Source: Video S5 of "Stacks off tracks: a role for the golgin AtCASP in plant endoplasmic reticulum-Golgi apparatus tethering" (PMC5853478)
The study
The authors express fluorescent full-length AtCASP, or a truncated form lacking its coiled-coil domains (AtCASP-ΔCC), in Arabidopsis thaliana. They use live imaging and optical tweezers to examine the physical relationship between Golgi bodies and the endoplasmic reticulum (ER).

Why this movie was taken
It belongs to a set comparing a Golgi-marker control, full-length AtCASP and AtCASP-ΔCC during trapping. It shows a cotyledon epidermal cell of a stable line. GFP-HDEL (green) labels the ER; mRFP-AtCASP-ΔCC (magenta) labels Golgi bodies. A focused infrared laser captures a Golgi body and moves it; the ER itself cannot be trapped. For trapping on the confocal set-up, leaves were pre-treated with latrunculin B to depolymerise actin and stop actin-based Golgi movement. The still frames supplied do not mark which Golgi body is trapped. Single panel, confocal, 20 frames; the printed clock runs from 00:00 to 10:27 s (10.27 s, about 0.5 s per frame). Scale bar 2 µm.

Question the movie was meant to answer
When a Golgi body is moved by the trap in a cell expressing AtCASP-ΔCC, how do the Golgi body and the nearby ER behave relative to each other over time?

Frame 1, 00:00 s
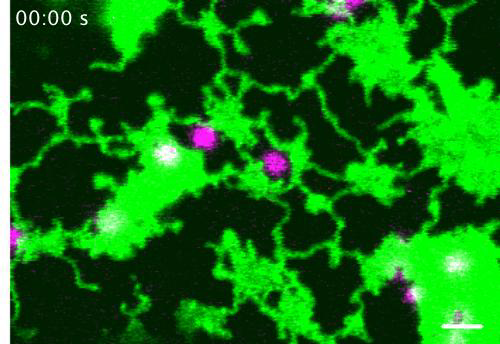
The cortical ER of this cotyledon epidermal cell forms one continuous membrane network, with GFP-HDEL in its lumen outlining thin tubules, their junctions and broad sheets. Plant Golgi bodies are separate, mobile stacks that normally travel with the ER, close to the export sites that supply their cargo. Earlier trapping work showed that pulling a Golgi body can draw an ER tubule after it, which implies a physical tether. AtCASP is a candidate: a golgin anchored in the Golgi membrane by its C-terminal end, with a coiled-coil that could reach toward the ER. The ΔCC form still marks Golgi bodies but lacks that reach, and may compete with the native protein. The trap tests whether the link holds under load, while latrunculin B removes actin-driven movement as the main alternative source of motion.

At this moment the Golgi bodies all lie on or close to ER. Several, about 1 µm across, overlap the sheets; one sits in a gap between a large sheet and a smaller ER patch, and another is nested in a small ER surround. This closeness does not prove attachment, since overlap in an optical section could be simple crowding. No displacement can be judged yet, and the trapped body cannot be identified.

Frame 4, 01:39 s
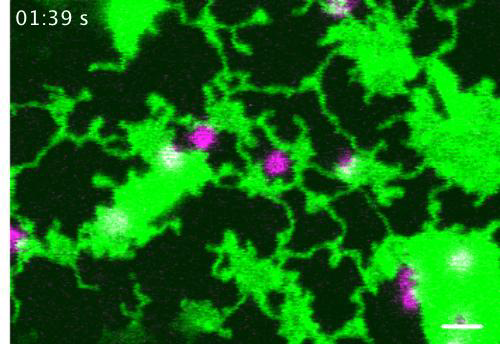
One Golgi body is now being carried away from the large ER sheet, and ER follows it at least part of the way. It is probably the trapped one, since it alone travels several micrometres while its neighbours barely shift and latrunculin B should have removed myosin-driven transport. Starting as faint AtCASP-ΔCC signal at the sheet margin, it crosses the gap to a small ER patch and passes to that patch's far side, about 4.8 µm in all, with the longest step last.

Behind it, a thin GFP-HDEL tubule appears where there was none and now bridges sheet and patch. This suggests some adhesion survives loss of the coiled-coils, perhaps through native AtCASP or other tethers, although independent tubule growth is possible. The body overlaps the patch, so whether it still holds the tubule's tip, or left it joined to the patch, is unclear. At about 0.5 s per frame the body moves at roughly 2–4 µm/s, so the bridging tubule forms within about a second.

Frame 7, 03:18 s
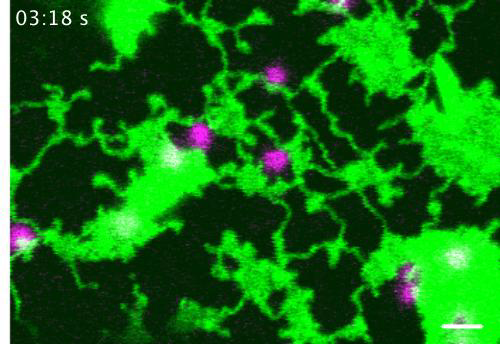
The trapped Golgi body leaves the small ER patch and is carried on for about 6 µm, still heading away from the sheet where it began, to a pre-existing cross-tubule, while its neighbours stay nearly still. The largest of its three steps is the last. ER still comes with it: a faint GFP-HDEL tubule first appears between patch and body, then lengthens along the body's path as it moves on. This strengthens the case for residual adhesion, since a tubule growing independently would be unlikely to keep pace and direction with the trap. The link could be native AtCASP or another tether; the movie cannot tell which.

On the way the body overlaps the tip of an ER arm belonging to the ER around its nested neighbour, and the new tubule then runs past that arm. Its last stretch could therefore have been drawn from the arm instead of the patch.

The first tubule, from the large sheet, stays joined to the patch after the body has gone. The body therefore seems to have handed it over, perhaps by membrane fusion, and drawn a second one.

ER signal now lies against the body where trailing tubule and cross-tubule meet. They may have fused or may only overlap, so the body's hold on its own tubule is again uncertain.

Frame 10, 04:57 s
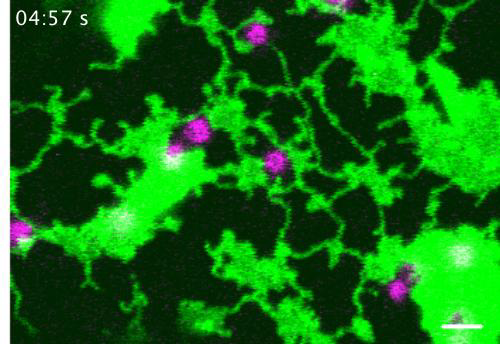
The trapped Golgi body pulls free of the cross-tubule and ER still goes with it, so its hold on ER was not lost there. As the body moves about 1.4 µm off, then a shorter step further, a thin GFP-HDEL tubule extends behind it from the cross-tubule, tip pointing at the body. The tubule drawn earlier now meets the cross-tubule where the new one starts, which suggests fusion into a junction, though crossing without fusing remains possible.

The last step, about 1.5 µm, doubles back sideways and loads the link differently, yet the link seems to hold. The tubule bends after the body, and its faint tip ends about 0.3 µm from the body's rim. It ended nearly as close, 0.1–0.2 µm, after the two straighter steps, and gaps this small are near the limit of resolution. The sideways pull therefore has not clearly loosened the hold; the last bit of membrane may simply be too thin or out of focus to see. The body now nestles into a pre-existing branched ER end, where it could form a new contact. Nothing here needs a weakened tether, and without the control and full-length lines the residual hold cannot be compared with a normal one.

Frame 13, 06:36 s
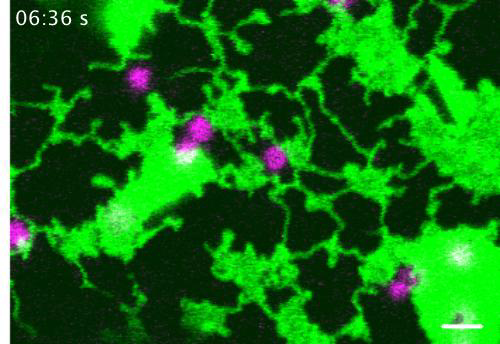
The ER still follows the trapped Golgi body, but now at a visible distance. The body swings past the end of the cross-tubule and travels about 6 µm in three steps, the first the longest, while its neighbours barely move. The branched ER end it had nestled into stays behind with no visible tubule, so that contact either did not form or did not hold.

The tubule drawn from the cross-tubule is no longer separate after the first step. The cross-tubule is then briefly doubled, with two GFP-HDEL strands side by side, so the tubule probably swung onto it and merged or retracted. Half a second later a short tubule emerges from the ER strand the body has just passed, then lengthens to about 2.5 µm, curving after the body. It may be a new tubule or the same membrane still being drawn. Its faint tip ends 0.7–1 µm from the body's rim, clearly further than the earlier tubule did, so the hold has probably loosened. Such directed growth suggests pulling through membrane or a tether too thin to see, but independent extension remains possible. The movie alone cannot attribute this lag to AtCASP-ΔCC.

The second tubule stays in the network, although its lower end has shifted from the patch's connecting strand to the ER around the nested Golgi body.

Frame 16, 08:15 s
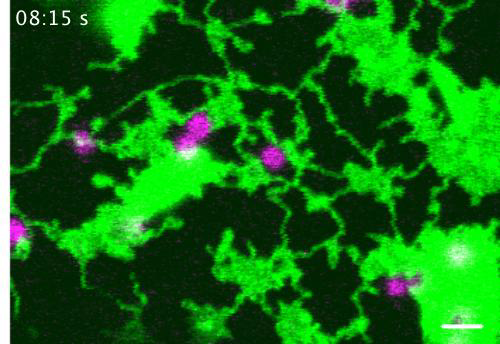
The ER keeps following the trapped Golgi body at a distance. The body travels about 5 µm in three steps, the first shortest and the second longest, while neighbouring Golgi bodies barely move. The GFP-HDEL tubule behind it lengthens from about 2.5 to 6–7 µm. At first its tip only reaches a projection of another large sheet, the one beside the untrapped Golgi pair; half a second later a faint stretch extends beyond the projection toward the body. When the body turns, this outer part swings to point at it again, which independent growth would hardly match. Before that turn the tip stops about 0.9 µm from the body's rim, much as it did at the last look, so the gap has not widened under the long pull. A thin, dim membrane or an unlabelled tether could span it.

The tubule now kinks where it crosses the projection, which probably pins it, perhaps by fusion. Its far end reaches a pre-existing ER stub beside the body, and the body itself overlaps an ER strand. New junctions may be forming there, though crowding could look the same.

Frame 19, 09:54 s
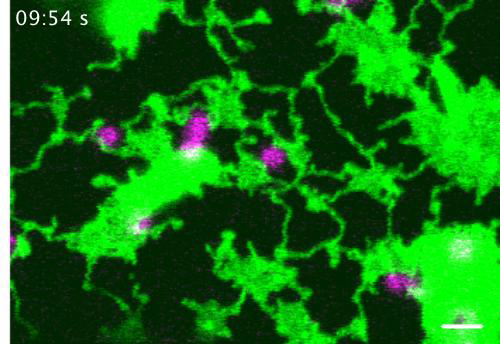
The Golgi body has now lost the tubule it drew. In the first half-second, the free outer stretch of ER, beyond where the projection of the sheet beside the Golgi pair pinned it, vanishes as the body shifts about 0.8 µm sideways. A curled GFP-HDEL remnant lies against that sheet's edge, then shortens, so the tubule probably detached and recoiled onto the sheet under membrane tension. Its base persists at the kink, which supports pinning there. The body moved little, so this looks like release of a weak hold rather than a break under a long pull. The suspected junction at the stub did not last: the stub remains, without the tubule.

The body moves back about 0.6 µm, then about 0.9 µm toward the sheet. The ER strand it overlapped now reaches it beside the stub, with ER wrapping its flank toward the sheet. Either it drew this membrane along or it uncovered ER already there. Transient hold fits a weakened tether, but only the control and full-length lines could attribute that to AtCASP-ΔCC.

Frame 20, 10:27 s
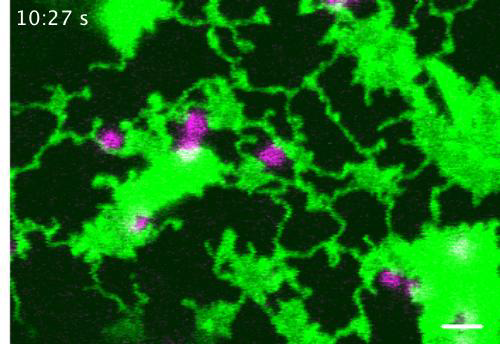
The trapped Golgi body barely moves in this last half-second, about 0.2 µm toward the neighbouring sheet, no more than some untrapped neighbours shift, so its contacts with the ER are not really under test. The ER strand still reaches its far flank beside the stub, and ER still lies along the side facing the sheet. The tubule it lost does not regrow, although the short remnant persists at the sheet edge. ER probably needs a moving Golgi body to pull it out, and a released tubule does not quickly find its way back. The small membrane changes between body and sheet look like ordinary remodelling.

Across the movie, then, ER repeatedly follows this Golgi body, closely at first and later with a wider gap, and is dropped more than once. That fits a link that still forms but holds poorly, perhaps because AtCASP-ΔCC displaces native AtCASP while other tethers remain; a commentary on this work describes the truncation as a dominant negative whose effect on ER dragging is incomplete [PMC5853868]. This movie by itself cannot show whether the release is abnormal.

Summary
Plant Golgi bodies normally stay associated with the ER, probably through physical tethers, and AtCASP is a candidate component. Here actin is depolymerised, so the trap should be the main force on the Golgi body that travels while its neighbours barely move.

By 01:39 this body leaves a large ER sheet, and a GFP-HDEL tubule comes to bridge sheet and neighbouring patch. By 03:18 it has gone on to a cross-tubule with a second tubule trailing, while the first stays in the network. By 04:57 it has left the cross-tubule with a third tubule, whose tip stays within about 0.3 µm of its rim. In the next run that tubule folds onto the cross-tubule and a fourth, or its continuation, emerges; by 06:36 its tip is 0.7–1 µm behind. It stretches to 6–7 µm by 08:15, swinging to follow the turning body. Its outer part is lost soon after, leaving a remnant by 09:54 on a second large sheet that had pinned it. At 10:27 the body is nearly still, touching other ER, and the tubule has not regrown.

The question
The movie answers partly. With AtCASP-ΔCC on the Golgi, ER first follows the trapped body closely, then mirrors its path across a gap, then is dropped. Close following is clearest from 01:39 to 04:57 and following at a distance from 06:36 to 08:15. Loss shows between 04:57 and 06:36 and again between 08:15 and 09:54, and 10:27 shows the body apart from its former tubule. This fits a link that forms but holds poorly. In the companion control (Golgi marker STtmd-mRFP) the tubule tip mostly touches or overlaps the trapped body, whereas in the companion full-length AtCASP cell the body also travels for a time without a visible tubule. The wider gap here therefore differs from the control, but one cell per line cannot show that losing the coiled-coils caused it. The trapped body is inferred and any tether is invisible. A commentary on the study describes AtCASP-ΔCC as a dominant negative with incomplete effect, implying other tethers [PMC5853868].

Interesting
First, drawn ER can become lasting network. The first tubule still joins patch and sheet at 10:27. The second also persists, although its lower end moved from the patch to the ER around a nested Golgi body, whereas the fourth was largely lost. Fusion at its end may stabilise a tubule. I am fairly confident of the persistence, less of the fusion. Photobleaching the tubule would test luminal continuity, and trapping in plants lacking RHD3, a GTPase that fuses ER membranes [PMC3866526], would test the mechanism.

Second, the gap between tubule tip and Golgi rim jumps from 0.1–0.3 µm (03:51–04:57) to 0.7–1 µm (06:03–06:36) and is similar at 07:42. Membrane too thin to show luminal GFP-HDEL, or an unlabelled tether, could span it, as could sequential imaging of a moving body. I am moderately sure of the gap. An ER-membrane marker, an export-site marker and faster imaging would help.

Third, two untrapped Golgi bodies beside the second sheet, 2.0 µm apart at 00:00, are touching or overlapping by 06:36 (1.4 µm between centres) and about 1.1 µm apart at the end. They may adhere, or ER remodelling may crowd them. I am unsure; longer untrapped recordings, or trapping one of the pair, would tell.

